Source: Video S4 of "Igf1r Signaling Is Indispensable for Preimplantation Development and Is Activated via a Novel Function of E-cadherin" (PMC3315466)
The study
The authors replace E-cadherin with N-cadherin, or with chimeras of the two, by knock-in into the mouse E-cadherin (Cdh1) locus, and follow embryos in culture with and without added compounds.

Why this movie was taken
Earlier work had reported that embryos with two N-cadherin knock-in alleles do not form a proper trophectoderm, the outer layer of the blastocyst, in standard culture. Here such embryos are cultured from E2.5 in 1 µM iloprost, a stable prostacyclin analogue; prostacyclin signalling is reported to suppress Caspase 3 activation. Transmitted-light images, no fluorescent marker, taken every 15 min for 24 h. Labels: N-cad ki/ki (homozygous, red text, left) and ki/+ (heterozygous control, green text, right). Another embryo, without its own label, is partly visible at the lower left. Embryos lie within the zona pellucida. No clock or scale bar is visible in the frames seen.

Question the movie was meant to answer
How do homozygous and heterozygous N-cadherin knock-in embryos develop over 24 h in iloprost, and do they differ?

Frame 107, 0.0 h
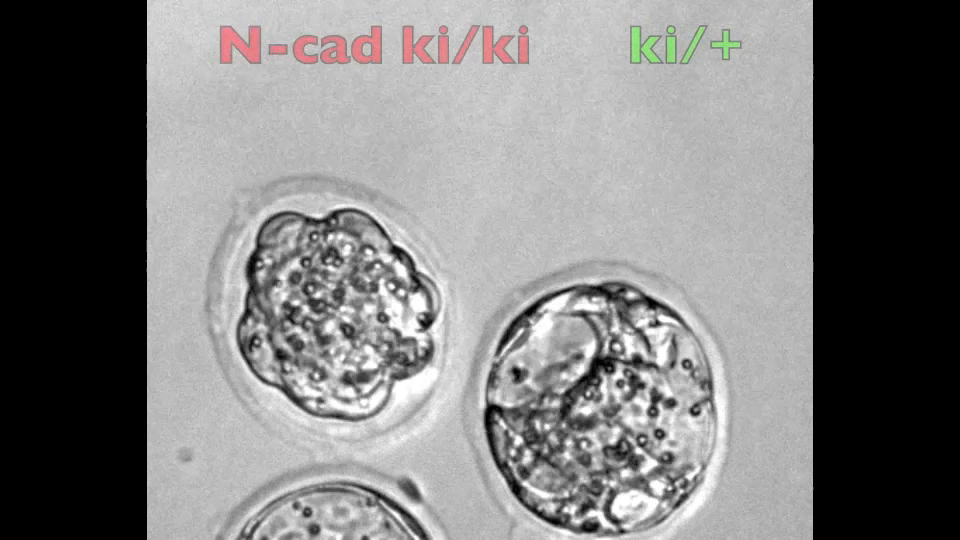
A mouse embryo at this stage builds its first epithelium. Outer cells of the compacted morula polarise, seal to each other with E-cadherin-based adherens junctions and tight junctions, and become trophectoderm. They pump Na+ inward, water follows, and a blastocoel opens beside the inner cell mass. The homozygote makes N-cadherin from both Cdh1 alleles, so once maternal E-cadherin runs down its cells must adhere through N-cadherin alone, while the heterozygote keeps one E-cadherin allele. The movie asks whether iloprost, perhaps by restraining Caspase 3, lets the homozygote form a working trophectoderm.

The two embryos already differ. The heterozygote has cavitated: smooth, stretched outer cells enclose a clear fluid space beside a granular cell mass, and the embryo nearly fills its zona, so its epithelium probably already holds fluid under pressure. The homozygote is still morula-like, its cells gathered in one mass but bulging individually along a scalloped edge, with open space beneath the zona and no definite blastocoel. N-cadherin, perhaps with residual maternal E-cadherin, evidently holds the cells together, but no sealed epithelium is evident. One frame cannot distinguish delay from failure. The partly visible neighbour also has a smooth, taut outline, but its genotype is unlabelled.

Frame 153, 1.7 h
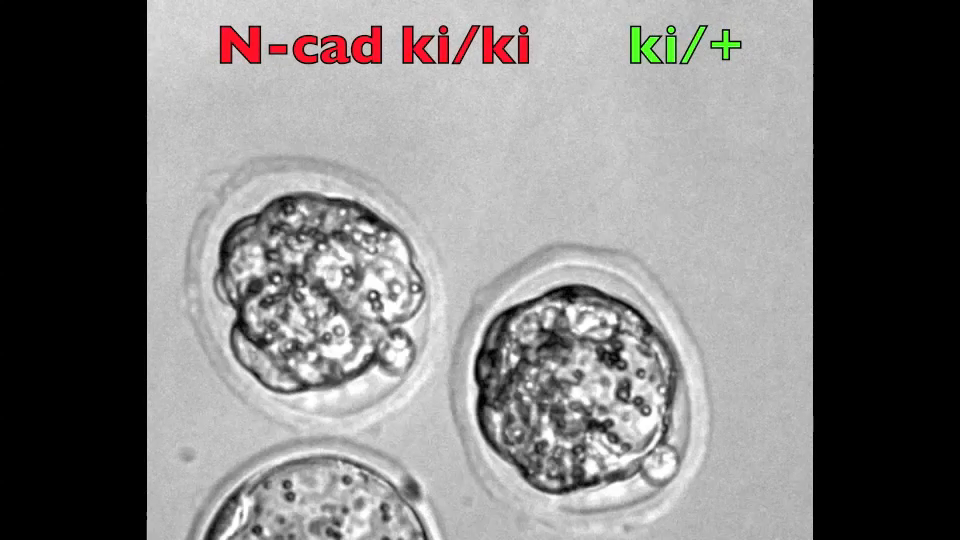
The heterozygote's blastocoel has collapsed. Its trophectoderm stays stretched against the zona through 0.5 h, but in the very next image, at 0.6 h, the clear cavity is gone and the embryo has lost about a fifth of its diameter, close to half its volume, opening a gap beneath the zona. So fast a loss fits fluid escaping through a brief breach in the outer epithelium, perhaps where tension, or a dividing cell, opened a junction, and it supports the earlier inference of pressure. Mouse blastocysts commonly collapse and refill as junctions reseal and Na+ pumping continues. Clear pockets appear under the outer cells at 1.2–1.4 h, but no sustained re-expansion follows by 1.7 h. The neighbour stays taut, which argues against an osmotic shock to the whole dish.

The homozygote shifts its bulging cells and remains lobed, with clefts between cells and no definite blastocoel. Its cells still cohere without visibly trapping fluid. A small round body now lies beside each embryo, possibly a polar body or an excluded cell or fragment.

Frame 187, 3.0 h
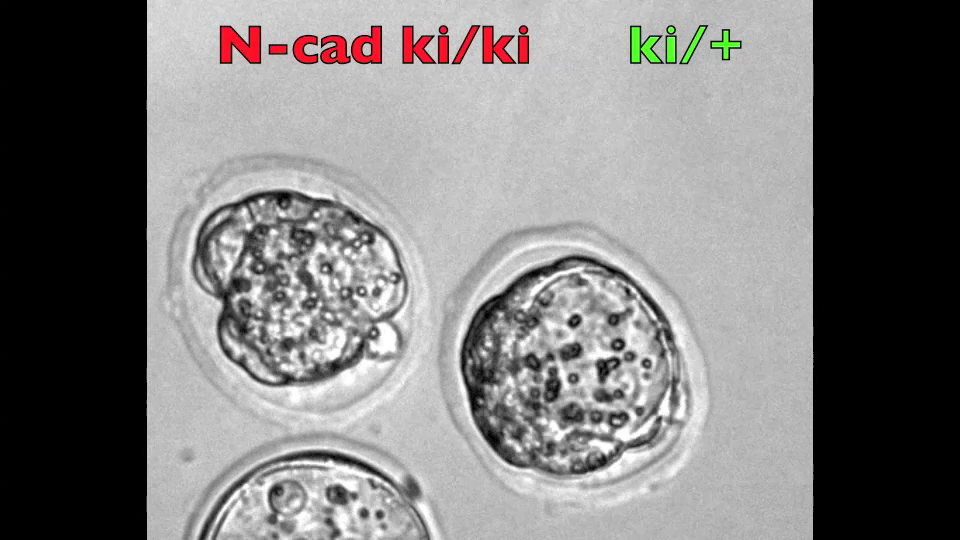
The heterozygote is refilling its blastocoel, so its outer epithelium has resealed. The clear space opposite the granular cell mass enlarges steadily from about 2.0 h. By 3.0 h it occupies most of the embryo, bounded by a thin trophectoderm and with the cell mass pushed to one side. The embryo swells back toward the zona and squeezes the small round body against it, although its diameter has so far recovered by only about 5%. Expansion over about an hour, after a much faster collapse, fits a transient leak followed by Na+ pumping, with water following. It supports the earlier reading that the epithelium was intact but briefly breached, and shows that one E-cadherin allele, beside one N-cadherin allele, suffices here, in iloprost.

The homozygote shows no such filling. Cell borders across its middle become less distinct, perhaps from tighter packing or a shift in focus, yet the notch beside one clear, smooth-edged lobe deepens. That lobe could be a bulging cell or a local fluid pocket. The cells cohere but have not formed a shared cavity.

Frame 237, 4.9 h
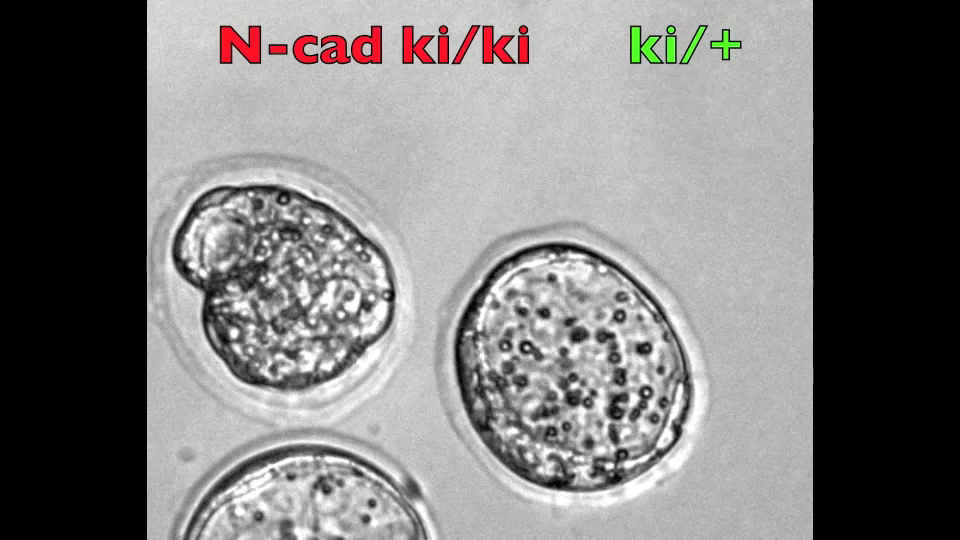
The heterozygote nearly completes its recovery: its resealed trophectoderm holds enough fluid to stretch the embryo against the zona. Indentations still mark the outer layer beside the cell mass at 3.6-4.2 h, then smooth out by 4.6 h as the gap beneath the zona almost closes. Droplets or vesicles spread apart across the clear region, probably because the trophectoderm cells carrying them are being flattened, and the granular cells are left as a thin band along one side. Pumping evidently outpaces leakage. By 4.9 h the embryo has about 98% of its diameter before the collapse, so recovery has taken about four hours, against a single interval between images for the collapse.

The homozygote's cells fit together more closely. The separate bulges along most of its edge merge into a smoother contour, which suggests late or renewed compaction through N-cadherin. One lobe stays set off by a deep notch and now shows a rounded clear area, possibly a small fluid pocket or vacuole, or a large nucleus. The embryo swells by only a few percent in diameter, so adhesion has improved without a shared blastocoel.

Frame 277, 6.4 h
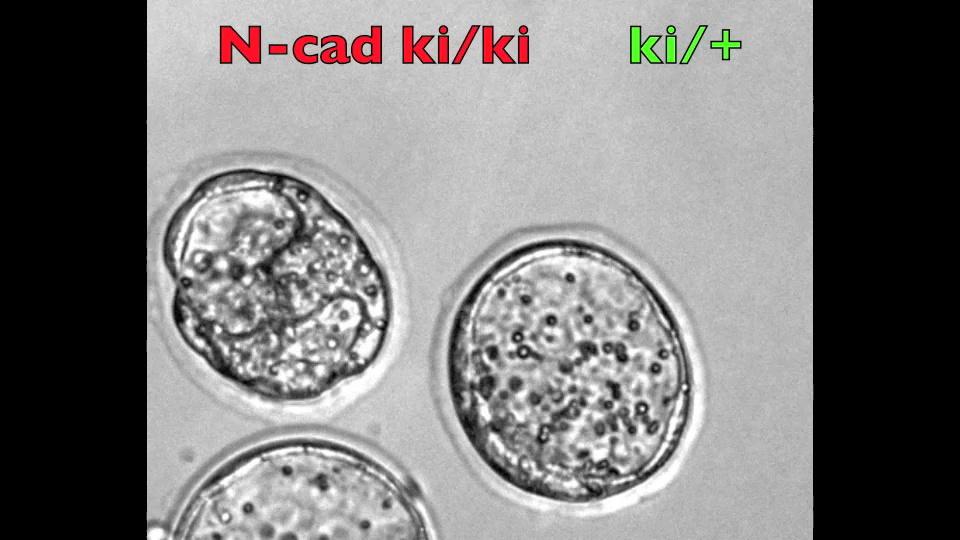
The homozygote has begun to trap fluid, so cells with no intact Cdh1 allele can evidently seal off a space here. The clear area in its notched lobe widens from about 5.4 h. By 6.4 h it is a broad cavity under a thin, stretched outer layer, with a curved boundary pressing into the granular cells. Its growth favours a fluid pocket over the large nucleus considered earlier. A second clear pocket becomes sharply outlined toward the opposite side from about 5.6 h, so fluid is probably collecting in separate spaces that have not visibly joined. The deep notch shallows and the embryo gains about 8% in diameter, as expected if Na+ pumping and water entry now outpace leakage. The tighter packing seen earlier probably helped. N-cadherin probably supports these seals: in the paper's companion Video S5, an E-cadherin-null embryo in iloprost never forms a cavity, so leftover maternal E-cadherin alone seems insufficient. Without an untreated homozygote, iloprost's contribution cannot be judged.

The heterozygote stays taut and grows by about 5% in diameter, so its resealed trophectoderm is holding pressure and still pumping. The homozygote therefore looks late rather than incapable of cavitation, though lasting trophectoderm function is unproven.

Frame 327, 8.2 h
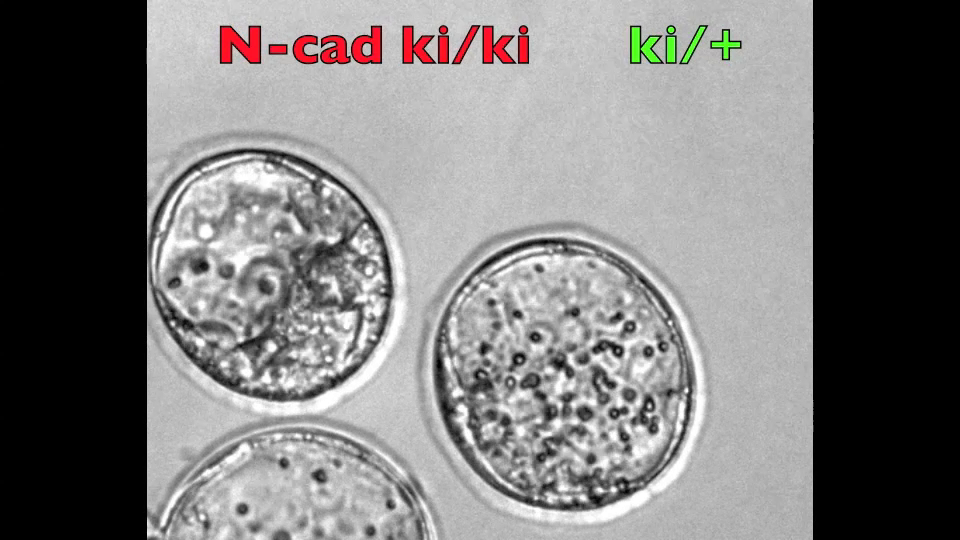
The homozygote now builds a true, expanding blastocoel: its outer cells hold fluid well enough to inflate the whole embryo. The cavity spreads past the old notch by about 7.0 h and then takes up much of the embryo, pushing the granular cells to the opposite side. The outer layer stretches thin over it, the notch is nearly gone by 7.6 h, and by 8.2 h the embryo is round and almost fills its zona. This steady swelling fits ion pumping, with water following, across junctions that now seal around the cavity.

The second pocket keeps its own outline until about 7.6 h, then becomes angular and hard to follow. It may be squeezed or may be opening into the main cavity. Taut lines appear among the granular cells from 7.6 h, probably cell edges or contacts being pulled as the cavity grows.

The heterozygote stays taut and enlarges slightly, without another collapse. The gap between genotypes has narrowed, which strengthens the reading of delay rather than failure.

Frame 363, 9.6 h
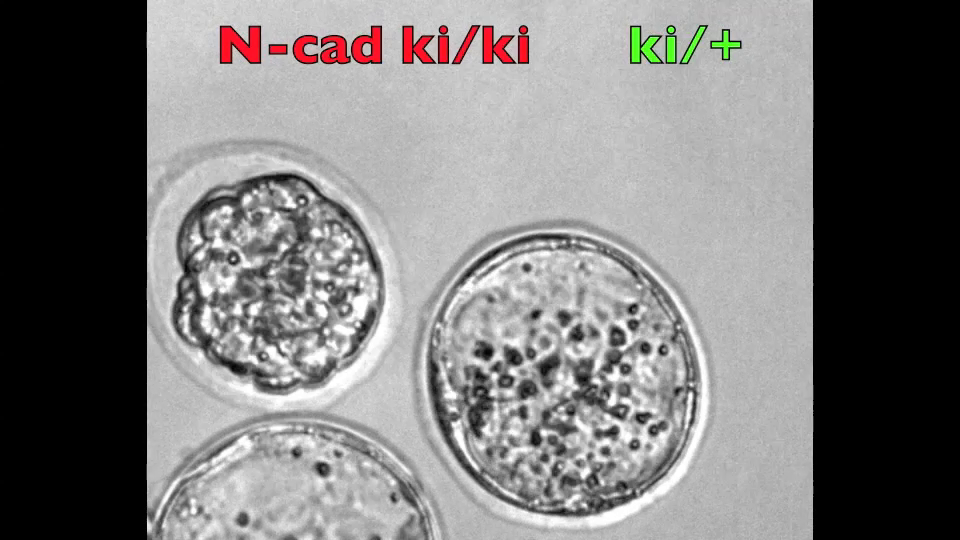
The homozygote's blastocoel has collapsed, much as the heterozygote's did earlier. A small loss comes first: at 8.6 h the embryo narrows by about 3% in diameter, then regains it by 9.2 h, as if a minor leak had resealed. Its outer layer stays stretched around the cavity through 9.2 h. By 9.4 h the shared fluid space is gone, and the embryo has pulled away from the zona, most clearly on the cavity side. Such a sudden loss fits fluid escaping through a breach between outer cells, and it supports the reading that the cavity was under pressure. Freed from that tension, the thin outer cells recoil and thicken into rounded lobes, and by 9.6 h the embryo has lost about 16% of its diameter, roughly 40% of its volume.

The cells remain together without obvious fragmentation, so a seal has probably failed rather than adhesion as a whole. Weaker N-cadherin junctions could make this more likely, but the heterozygote's own collapse means that one event cannot show it. Refilling would indicate that the epithelium can repair itself. The heterozygote and the neighbour stay taut, which argues against a dish-wide disturbance.

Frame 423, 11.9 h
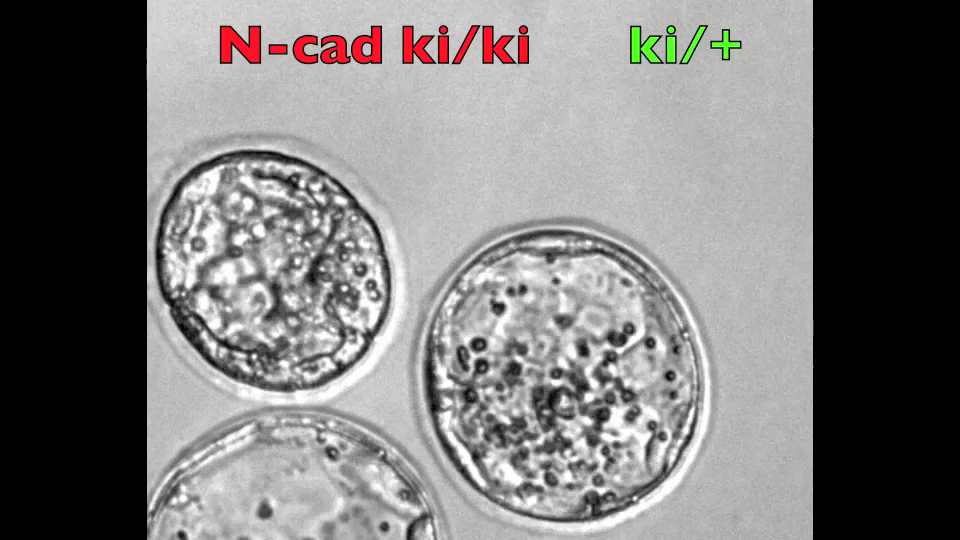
The homozygote repairs its epithelium and reinflates, passing the test set by its collapse. The outer cells first round up further, and the surface stays deeply lobed until around 10.4 h. This fits cells relaxing and contracting once the fluid pressure is gone. From about 10.7 h an inner boundary appears beneath the outer cells, so fluid is probably collecting there again. The lobes then flatten into a continuous layer, and by 11.9 h the embryo is round and nearly fills its zona. The interior still looks granular, probably because cells above or below the cavity are seen through it.

Regaining about 95% of its earlier diameter takes about 2.5 h, against nearly four for the heterozygote after its first collapse, and implies resealed junctions and sustained ion pumping. Collapse therefore did not mean lasting failure of N-cadherin adhesion, in iloprost at least.

The heterozygote keeps growing until 11.6 h while its outer layer develops local inward bulges from about 10.7 h, possibly trophectoderm cells rounding to divide. By 11.9 h it has shrunk by about 3% in diameter, so it is losing tension, probably through a small leak.

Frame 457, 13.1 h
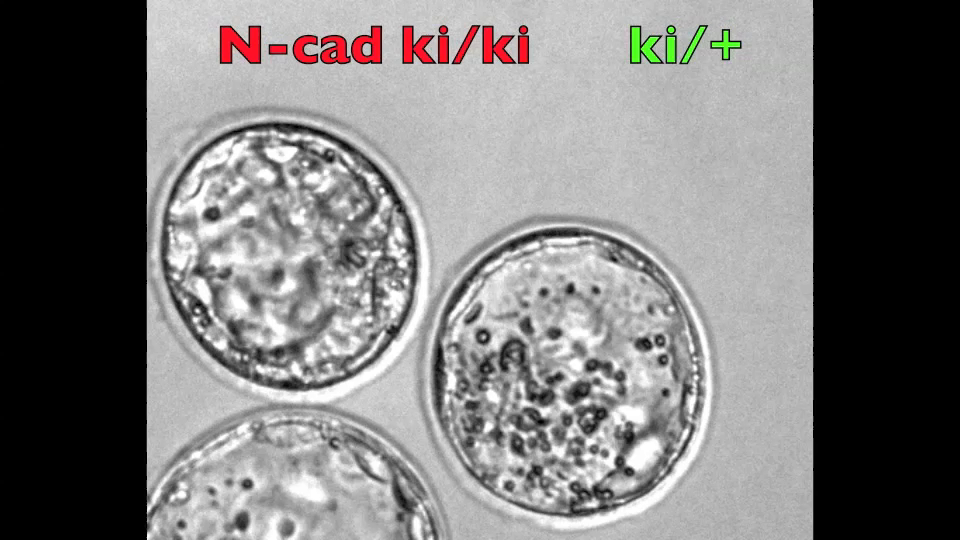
The homozygote keeps inflating after its repair, so its resealed trophectoderm is now retaining fluid over hours rather than only regaining its earlier shape. Its diameter grows by about a tenth between 11.9 and 13.1 h, roughly a third more volume if it stays spherical. The outer cells spread into a thinner rim with a few bulges facing inward, and the middle clears while granular cells remain concentrated on one side. Steady swelling without another collapse fits ion pumping outpacing leakage, and suggests that its N-cadherin-based junctions are withstanding renewed stretch.

The heterozygote, meanwhile, leaks a second time. Between 12.0 and 12.2 h it shrinks abruptly by a further 6% in diameter, leaving it about 8% below its size at 11.6 h, roughly a fifth of its volume. A gap opens beneath the zona and the outer cells thicken and bulge inward. It then rounds up slowly and regains less than half of the lost diameter by 13.1 h, as expected if the breach reseals and pumping resumes. Paired bulges at 12.5 h could be a dividing cell, but no chromosomes are resolved to show it. The two embryos draw closer in size both because the homozygote swells and because the control has lost fluid.

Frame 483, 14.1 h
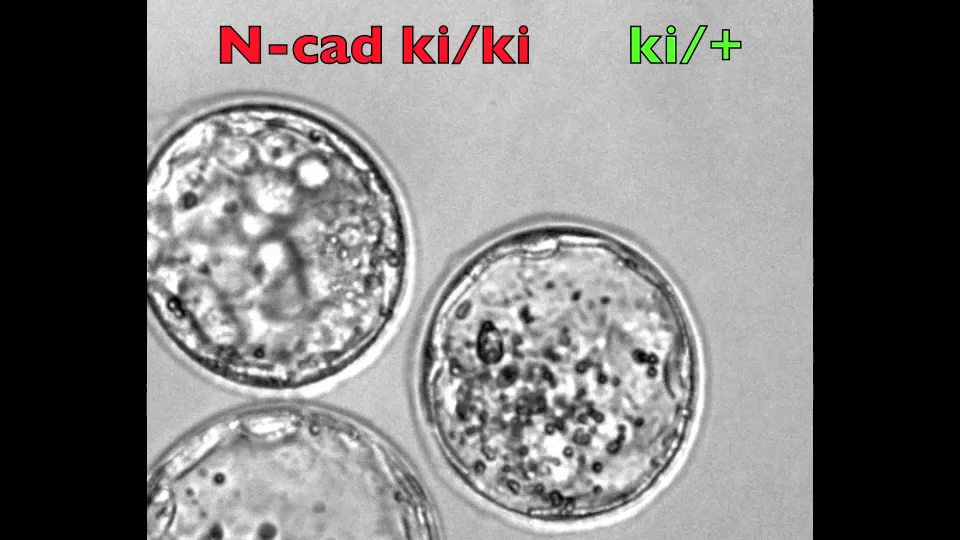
The homozygote keeps inflating, so its trophectoderm is still holding pressure and now comes within about a tenth of the heterozygote's volume. The embryo gains about 5–6% in height from 13.1 to 14.1 h, a little under a fifth more volume if it stays spherical. Its outer cells are drawn into a thinner, smoother rim close against the zona. Steady swelling without another collapse implies that ion pumping continues and that the repaired junctions tolerate growing tension.

Within the embryo, several rounded clear spots sharpen from about 13.6 h beside dark branching lines. These lines are probably borders of flattened cells lying above or below the cavity. The spots could be small fluid pockets or vacuoles, although a focus shift or slight rotation could also reveal them. Granular cells remain concentrated on one side, consistent with an inner cell mass, but cell fate is untested.

The heterozygote grows by only about 2% in diameter and still has not regained its size before the 12 h leak; one inward bulge persists from 13.5 h without collapse. The near match in size therefore partly reflects fluid the control has lost, not only the homozygote's catching up.

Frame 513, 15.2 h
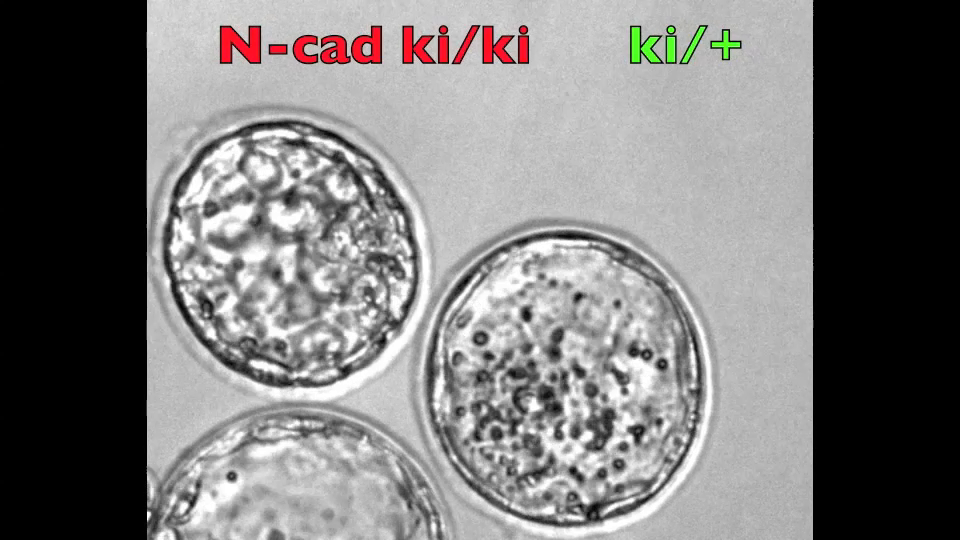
The homozygote's blastocoel loses fluid again, but this time only in part. Its trophectoderm holds the cavity taut until 14.9 h; by 15.0 h the embryo has shrunk, and by 15.2 h its height is down about 7%, roughly a fifth of its volume if it stays spherical. So quick a loss after hours of swelling fits a small breach between outer cells, probably at a junction strained by the recent expansion. A wave of contraction in the outer cells could also have squeezed fluid out.

As tension falls, the outer layer thickens and its edge becomes slightly wavy. The clear spots and dark borders crowd into a finer mesh, as expected if cells of the cavity wall, seen face-on, recoil and thicken. The embryo stays round and coherent, unlike the deeply lobed state after its first collapse, so the leak may be limited, or still in progress.

The heterozygote stays inflated, and its persistent inward bulge flattens by 15.2 h. Repeated leakage hints that the homozygote's seals are less secure, but the heterozygote has leaked too.

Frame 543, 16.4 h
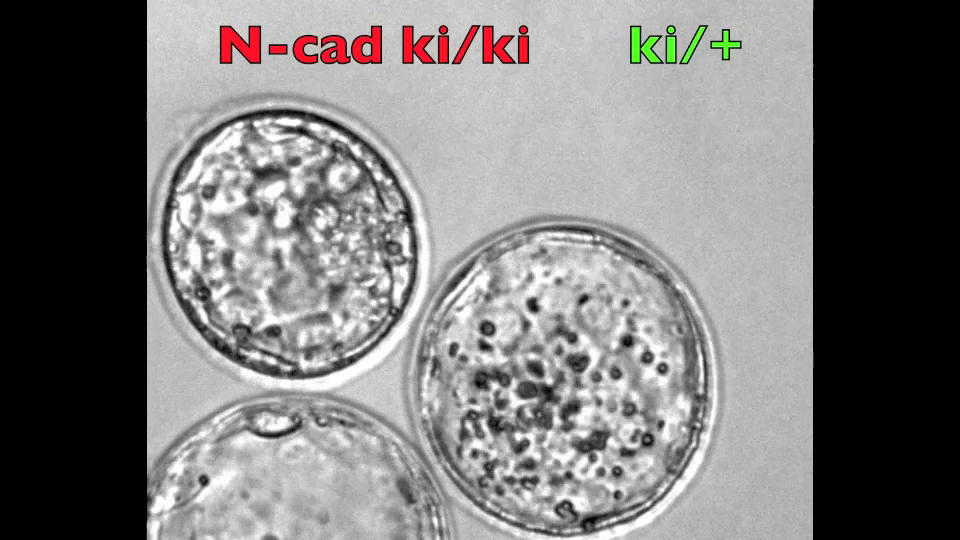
The homozygote stops leaking and holds its blastocoel, so its second fluid loss was limited and did not progress to a full collapse. Its size changes by only 1–2% over the interval, but its slightly wavy rim becomes smooth and taut by 16.4 h. The breach has therefore probably resealed, with ion pumping now roughly balancing or just exceeding leakage.

The granular cells stay gathered on one side. From 15.8 to 16.2 h a dark border separates them from the flatter cavity wall, as expected for an inner cell mass beside a blastocoel, then blurs, perhaps as cells shift or focus changes.

The heterozygote keeps expanding, by about 4–5% in diameter or roughly 15% in volume. A clear inward bulge in its outer layer grows from 15.8 h and flattens by 16.4 h without collapse. The size gap I called nearly closed has reopened, to perhaps half again the homozygote's volume. The homozygote can thus repair its trophectoderm, but it retains fluid less steadily here.

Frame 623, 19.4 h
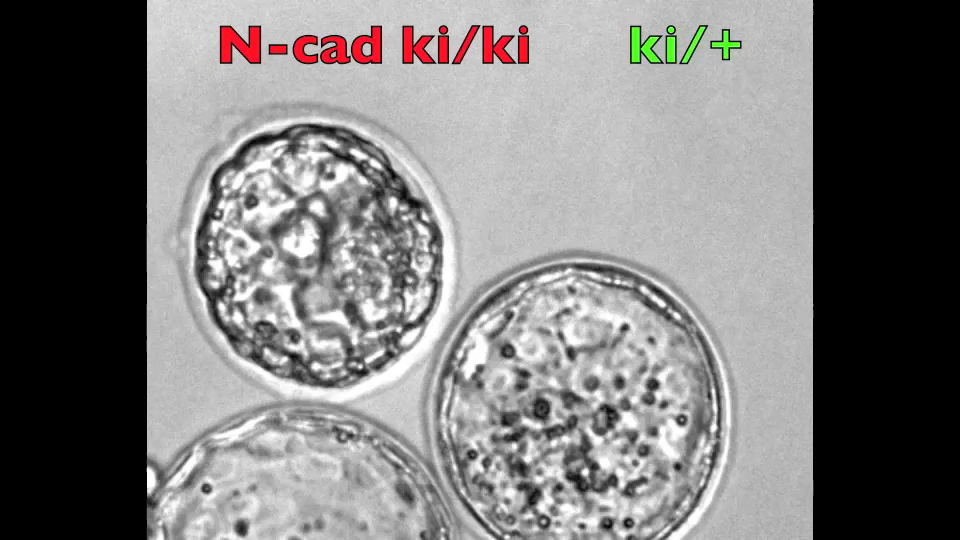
Both embryos inflate their blastocoels and then lose part of the fluid abruptly, about an hour apart. The heterozygote leaks first: between 18.0 and 18.2 h its diameter drops by about a tenth, roughly a quarter of its volume, and then it slowly regains some size, as expected if the breach reseals and ion pumping resumes.

The homozygote's trophectoderm meanwhile stretches by about 4–5% in diameter until about 18.7 h. A dark border between its granular cells and the flatter cavity wall sharpens again, supporting an inner cell mass facing a blastocoel. The embryo then loses fluid in two steps: it slips by about 4% in diameter at 19.0 h, recovers slightly at 19.1 h, and by 19.4 h has lost a similar fraction of its volume to the heterozygote. A seal that first gives way slightly and then fails more fully would explain this. Its outer cells, released from tension, thicken into a scalloped rim but stay joined, so a local seal has probably failed rather than adhesion generally.

The neighbour stays taut, arguing against a dish-wide cause. The heterozygote leaks just as sharply here, so these losses do not by themselves mark the homozygote's junctions as weaker.

